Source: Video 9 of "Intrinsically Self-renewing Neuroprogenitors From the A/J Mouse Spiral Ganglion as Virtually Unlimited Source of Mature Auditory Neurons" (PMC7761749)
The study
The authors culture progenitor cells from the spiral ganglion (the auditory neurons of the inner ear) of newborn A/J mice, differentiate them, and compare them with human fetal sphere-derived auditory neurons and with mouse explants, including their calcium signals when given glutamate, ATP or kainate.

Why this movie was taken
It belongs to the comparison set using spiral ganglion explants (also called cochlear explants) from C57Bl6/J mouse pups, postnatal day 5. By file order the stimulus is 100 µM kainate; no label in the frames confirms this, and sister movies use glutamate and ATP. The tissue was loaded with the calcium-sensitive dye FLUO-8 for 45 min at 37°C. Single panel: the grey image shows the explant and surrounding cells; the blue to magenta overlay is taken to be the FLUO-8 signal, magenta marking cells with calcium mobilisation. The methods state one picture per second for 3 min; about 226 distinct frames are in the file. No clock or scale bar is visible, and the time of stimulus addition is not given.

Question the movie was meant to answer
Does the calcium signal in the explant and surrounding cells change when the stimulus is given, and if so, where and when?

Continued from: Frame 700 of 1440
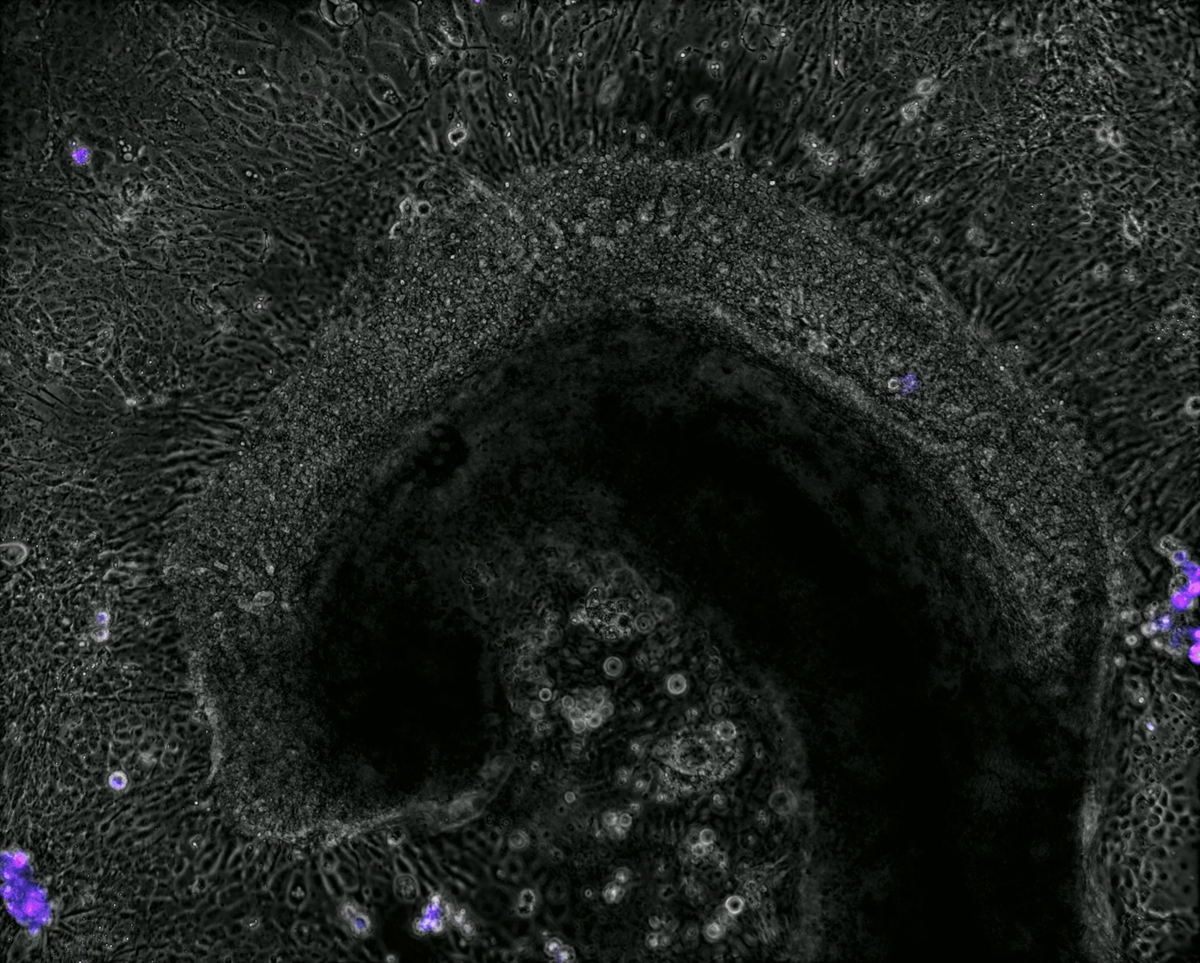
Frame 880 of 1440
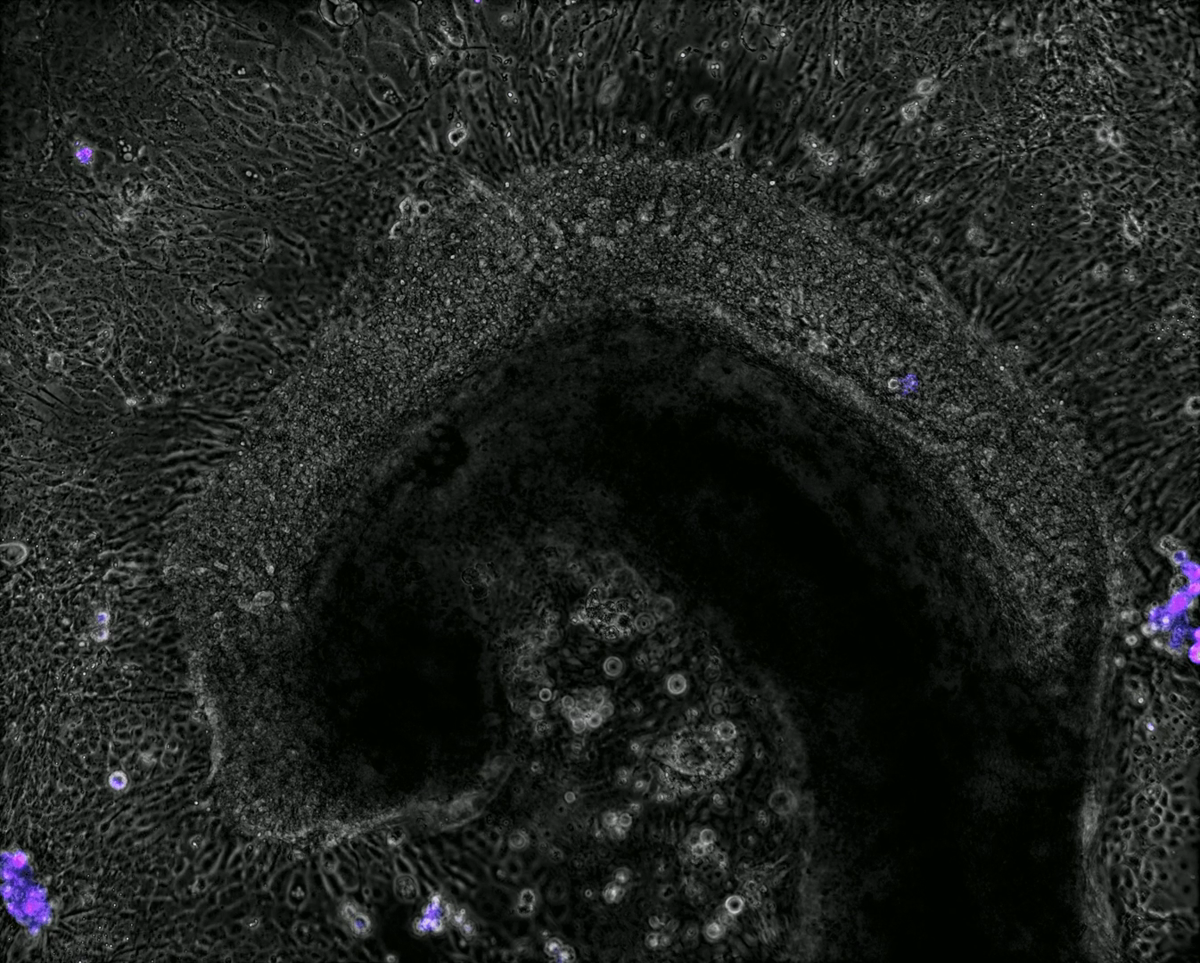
The calcium rise now spreads within the outer-flank cluster, from the early risers to adjoining cells on the explant-facing side. These cells stay near their earlier level at first, begin to climb in the next-to-last image of this stretch and are clearly brighter in the last, about eight images after the dish moved. The cell next to the first riser climbs first, the explant-facing group follows, and the middle of the cluster is starting. The cell outlines stay in place, so calcium or a signal is moving through the clump and not the lit cells themselves.

A rise that reaches neighbours in sequence suggests ATP or transmitter released by the early responders, or coupling through gap junctions. Progressive failure of calcium control in a damaged clump, or slow drug penetration into it, could do the same.

The rim cell dips to about a third of its peak rise and then recovers slightly, so its decline pauses, perhaps through renewed entry or store release. The rim and carpet otherwise stay below threshold, so the spread is confined to the cluster.

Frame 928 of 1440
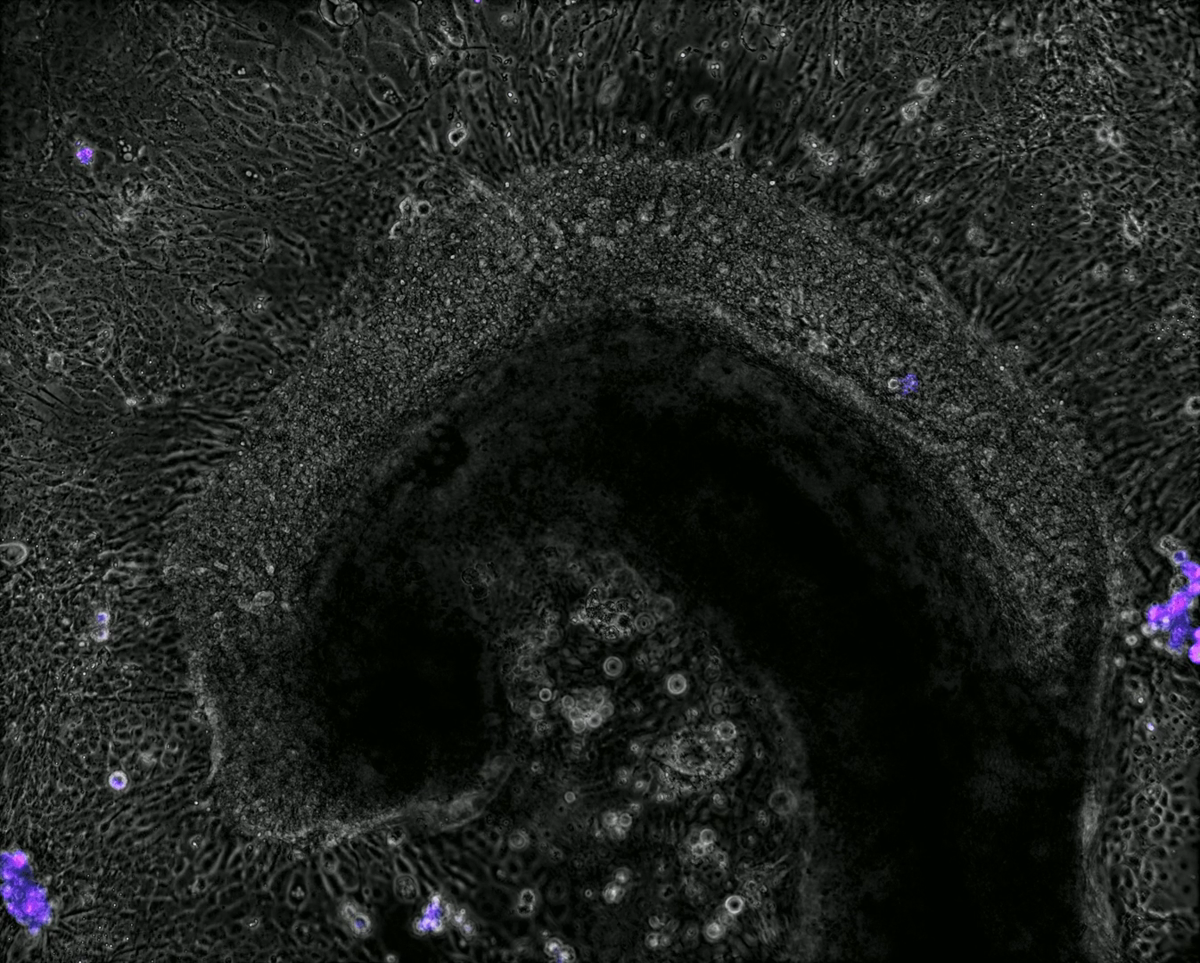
The calcium rise in the outer-flank cluster is still growing and spreading. Within one image interval the explant-facing cells gain more FLUO-8 signal, the middle of the cluster climbs strongly, and the cell at its lower edge begins to follow. The rim cell holds at about two fifths of its peak rise, and no other cell in the rim or carpet joins.

The front crosses roughly half a cell diameter per image, slow but continuous, as expected when each cell has to be recruited by its neighbour. In neonatal cochlea, spontaneous rises pass between inner border cells at about 2 µm per second and die out after about three cells (PMC8455828), so a short, slow spread within a clump is plausible for cochlear cells. Without a scale bar or a certain frame rate the speeds cannot be matched. ATP release, gap-junction coupling and injury spreading through the clump all remain possible, and only blockers could separate them.

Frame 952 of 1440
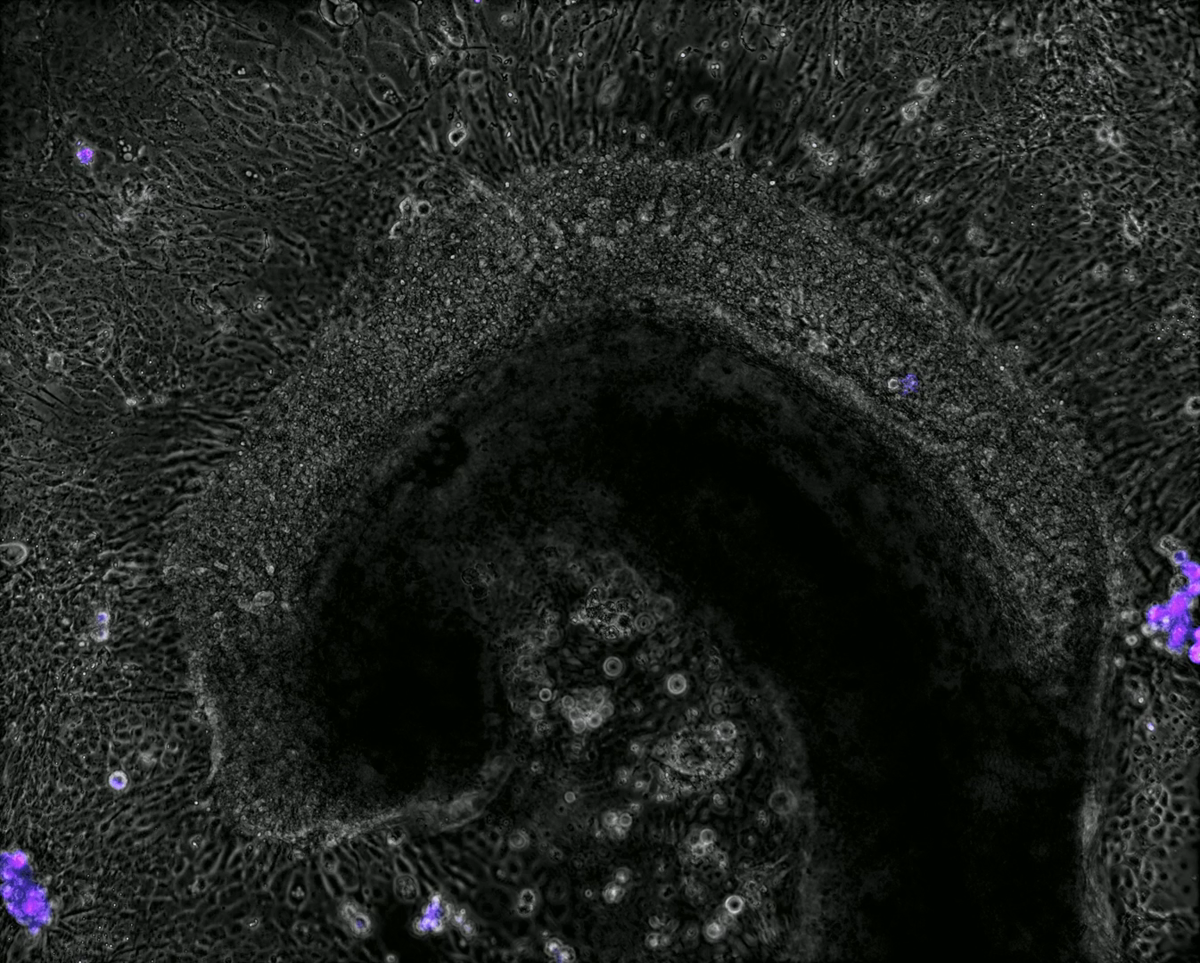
The rise keeps moving through the outer-flank cluster toward its lower edge. In one image interval the middle cells make their largest step, the lower-edge cell climbs further, and the explant-facing cells gain only a little, so the early part of the spread is near its crest while the later part is still rising. Such staggered timing fits a relay between neighbours better than one stimulus acting on all these cells at once.

The rim cell's FLUO-8 signal is weak but present, slightly lower than in the previous image. The bright, rounded cell directly beside it stays below threshold, so a rounded shape alone does not predict high calcium in this culture, and the rim cell's rise has not visibly recruited even an immediate neighbour. The rim cell is therefore probably responding on its own, through its own receptors or through damage to its own membrane, unlike the coupled behaviour of the cluster.

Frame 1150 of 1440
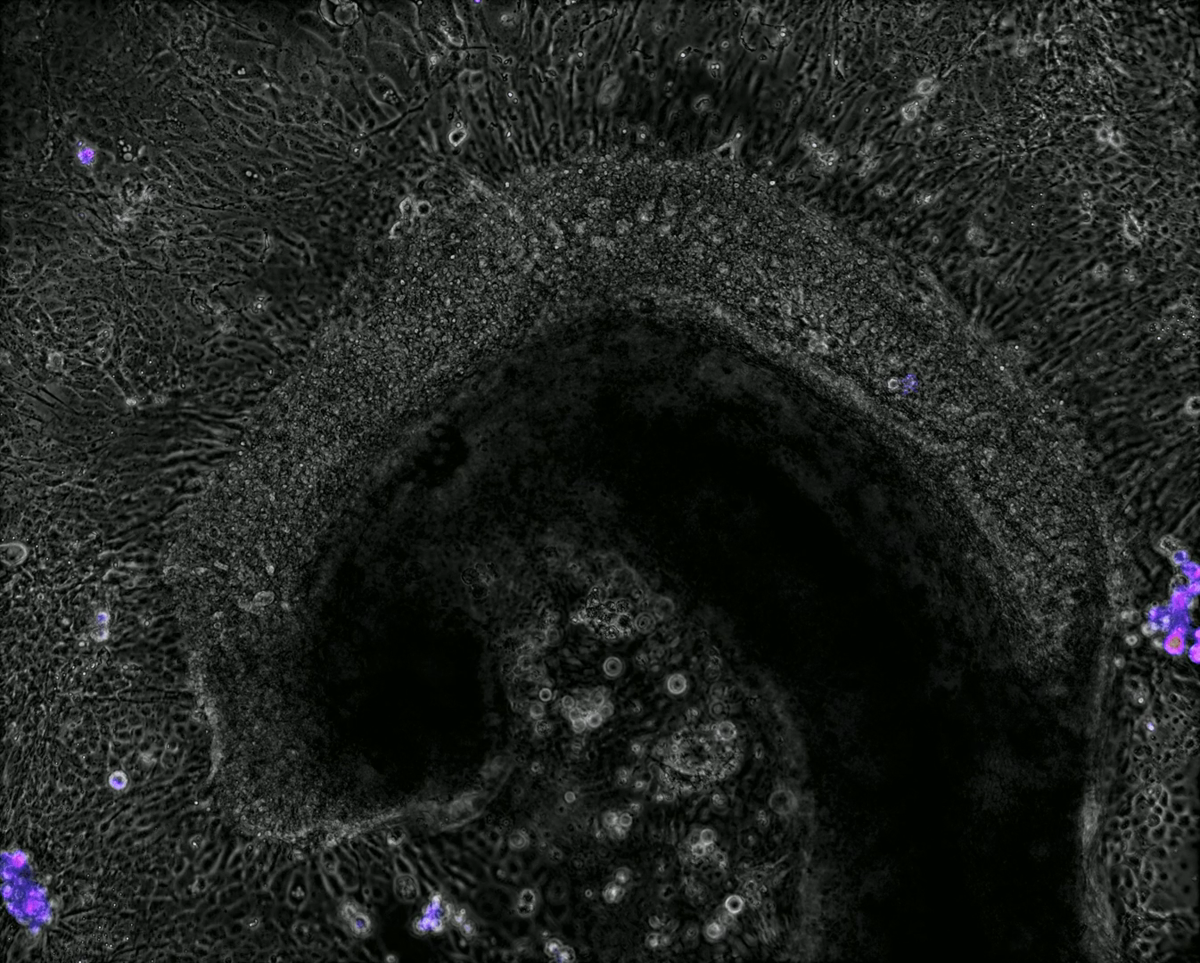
The relay reaches the cell at the lower edge of the outer-flank cluster, which raises its calcium to the strongest level seen in this clump. Its FLUO-8 signal, already climbing, peaks two images into this stretch, about twelve images after the dish moved. It then falls only modestly, keeping roughly four fifths of its rise, so this is a step to a high level more than a complete transient.

The cells recruited before it now decline: the explant-facing and upper cells from the start of the stretch, the middle cells soon after. Crest following crest through adjoining cells supports a signal passed between them, such as ATP or a gap-junction messenger. In the earlier cells pumps are lowering calcium, which argues against wholesale membrane failure there. The lower cell could have larger stores or continuing entry, or could be injured.

The rim cell falls to about a fifth of its peak rise. The rest of the rim and carpet stays below threshold, so the spread does not leave the cluster in these images.

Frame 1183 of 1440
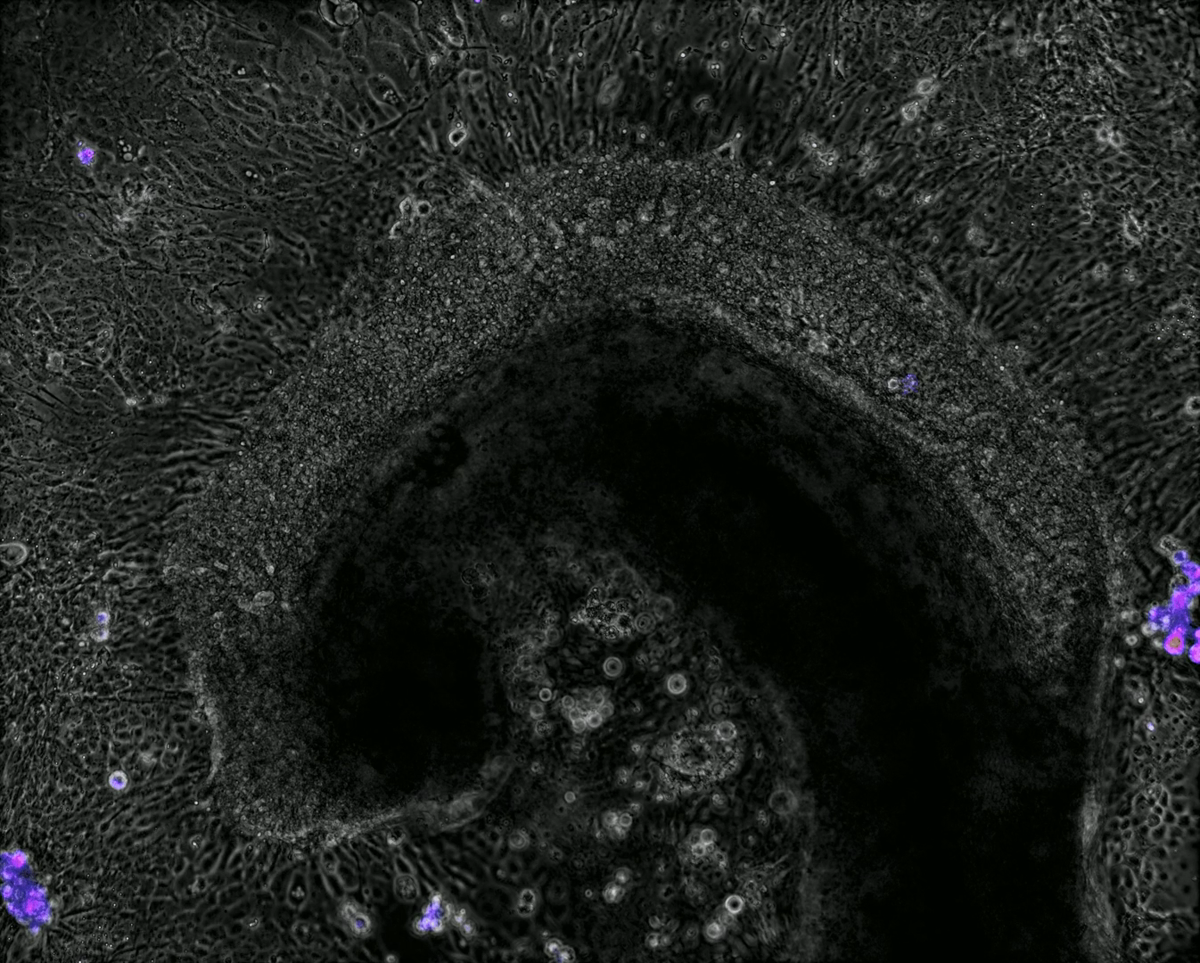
The culture shows no change because both frames carry the same camera image. The lower-edge cluster cell still holds most of its calcium rise and the rim cell is faint, but nothing can be read here about how fast either is clearing its calcium.

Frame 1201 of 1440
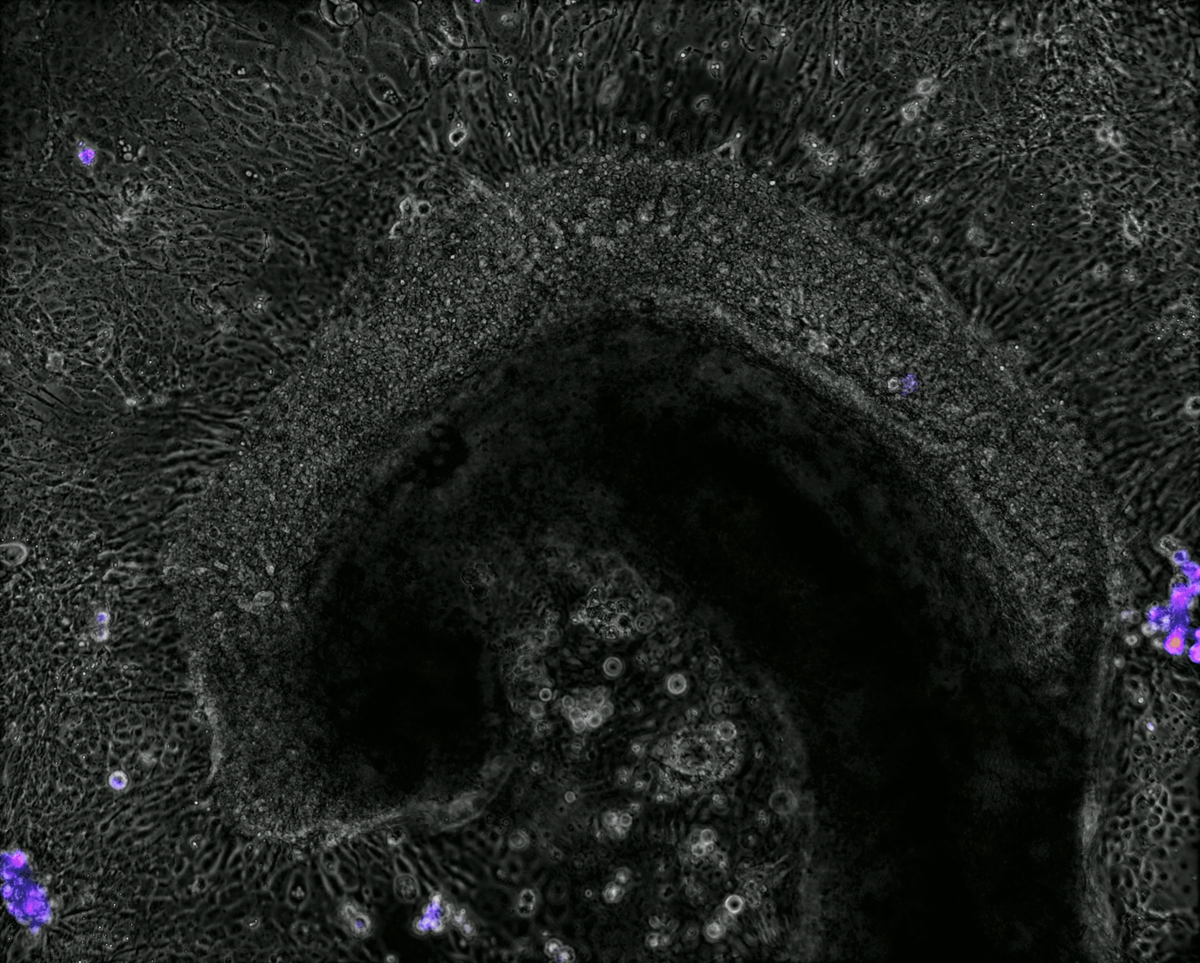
A small rounded cell between the outer-flank cluster and the explant edge now shows its first faint calcium signal, just as the relay within the cluster is subsiding. In this single image interval its FLUO-8 signal crosses the display threshold, while the upper and middle cluster cells fall further. The lower-edge cluster cell brightens slightly again, so its calcium is fluctuating on a high level and not steadily clearing.

The new cell does not touch the brightest cells, so a diffusible signal such as ATP could have reached it across a short gap, although a spontaneous rise or slow loss of calcium control would look the same at first. Its position makes it the closest approach of the cluster's activity to the explant.

FLUO-8 is a single-wavelength dye, so its brightness depends on loading as well as calcium. The faint rim cell and this faint new cell therefore cannot be assumed to hold less calcium than the cluster cells; only changes within each cell are informative.

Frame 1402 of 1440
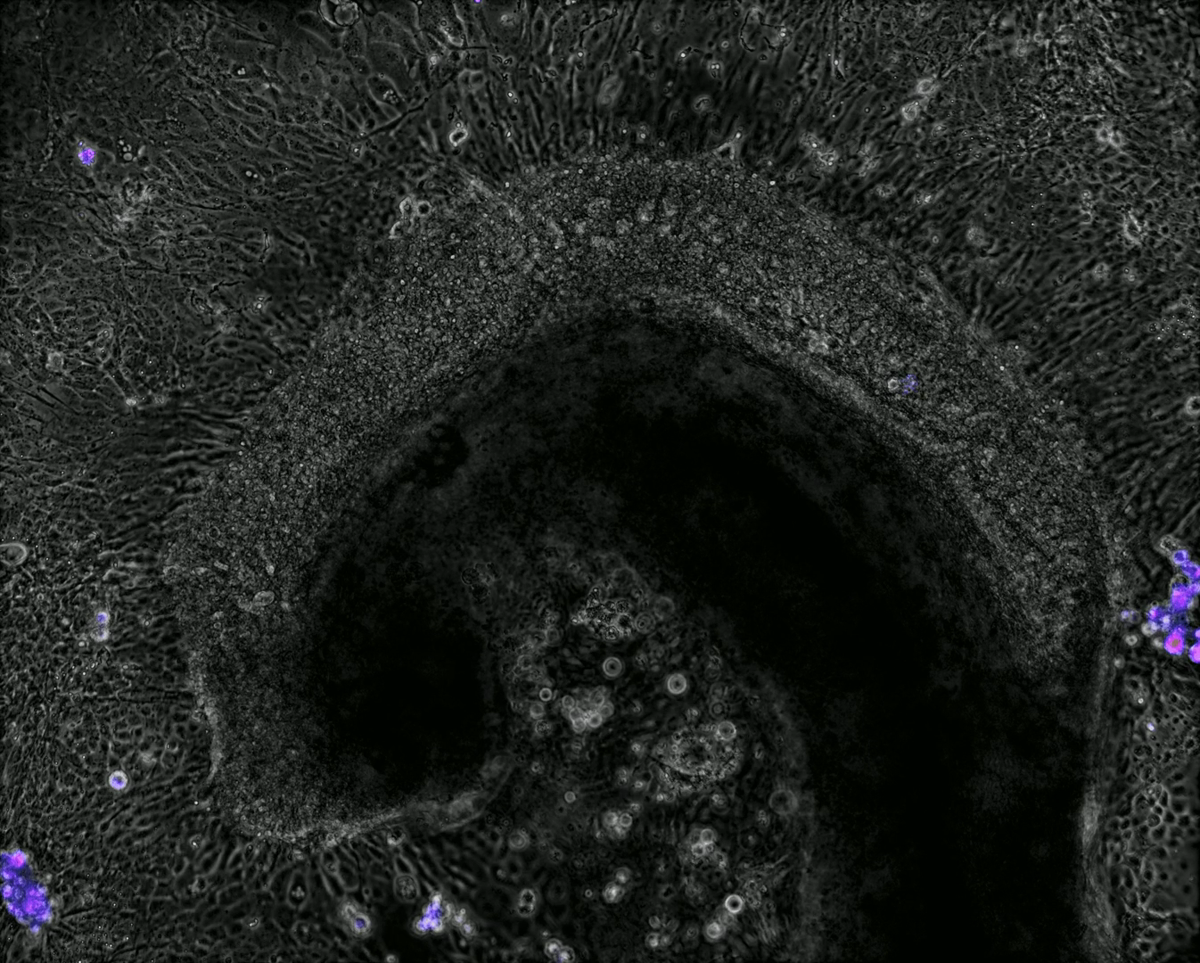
The small rounded cell between the cluster and the explant edge continues to raise its calcium, and a faint signal appears in the cell beside it. Over these four image intervals its FLUO-8 signal roughly triples and levels off in the last two. This confirms a recruitment outside the main clump that builds gradually, as expected of a weak diffusing signal or of slow calcium leak, and not the abrupt onset expected of kainate opening receptors on an exposed neuron.

The upper and middle cluster cells keep lowering their calcium, while the lower-edge cell falls only slightly from its small rebound and still holds most of its rise. Neighbouring cells thus differ in how well they clear calcium, whether through continuing entry, depleted pumps or injury. The isolated carpet cell stays steady, so general bleaching does not explain the decline in the cluster.

The rim cell has sunk to about an eighth of its peak rise, close to rest, which makes its event a slowly recovering transient. No other rim or carpet cell joins. Neurons in the opaque core, and responses below threshold, remain untested.

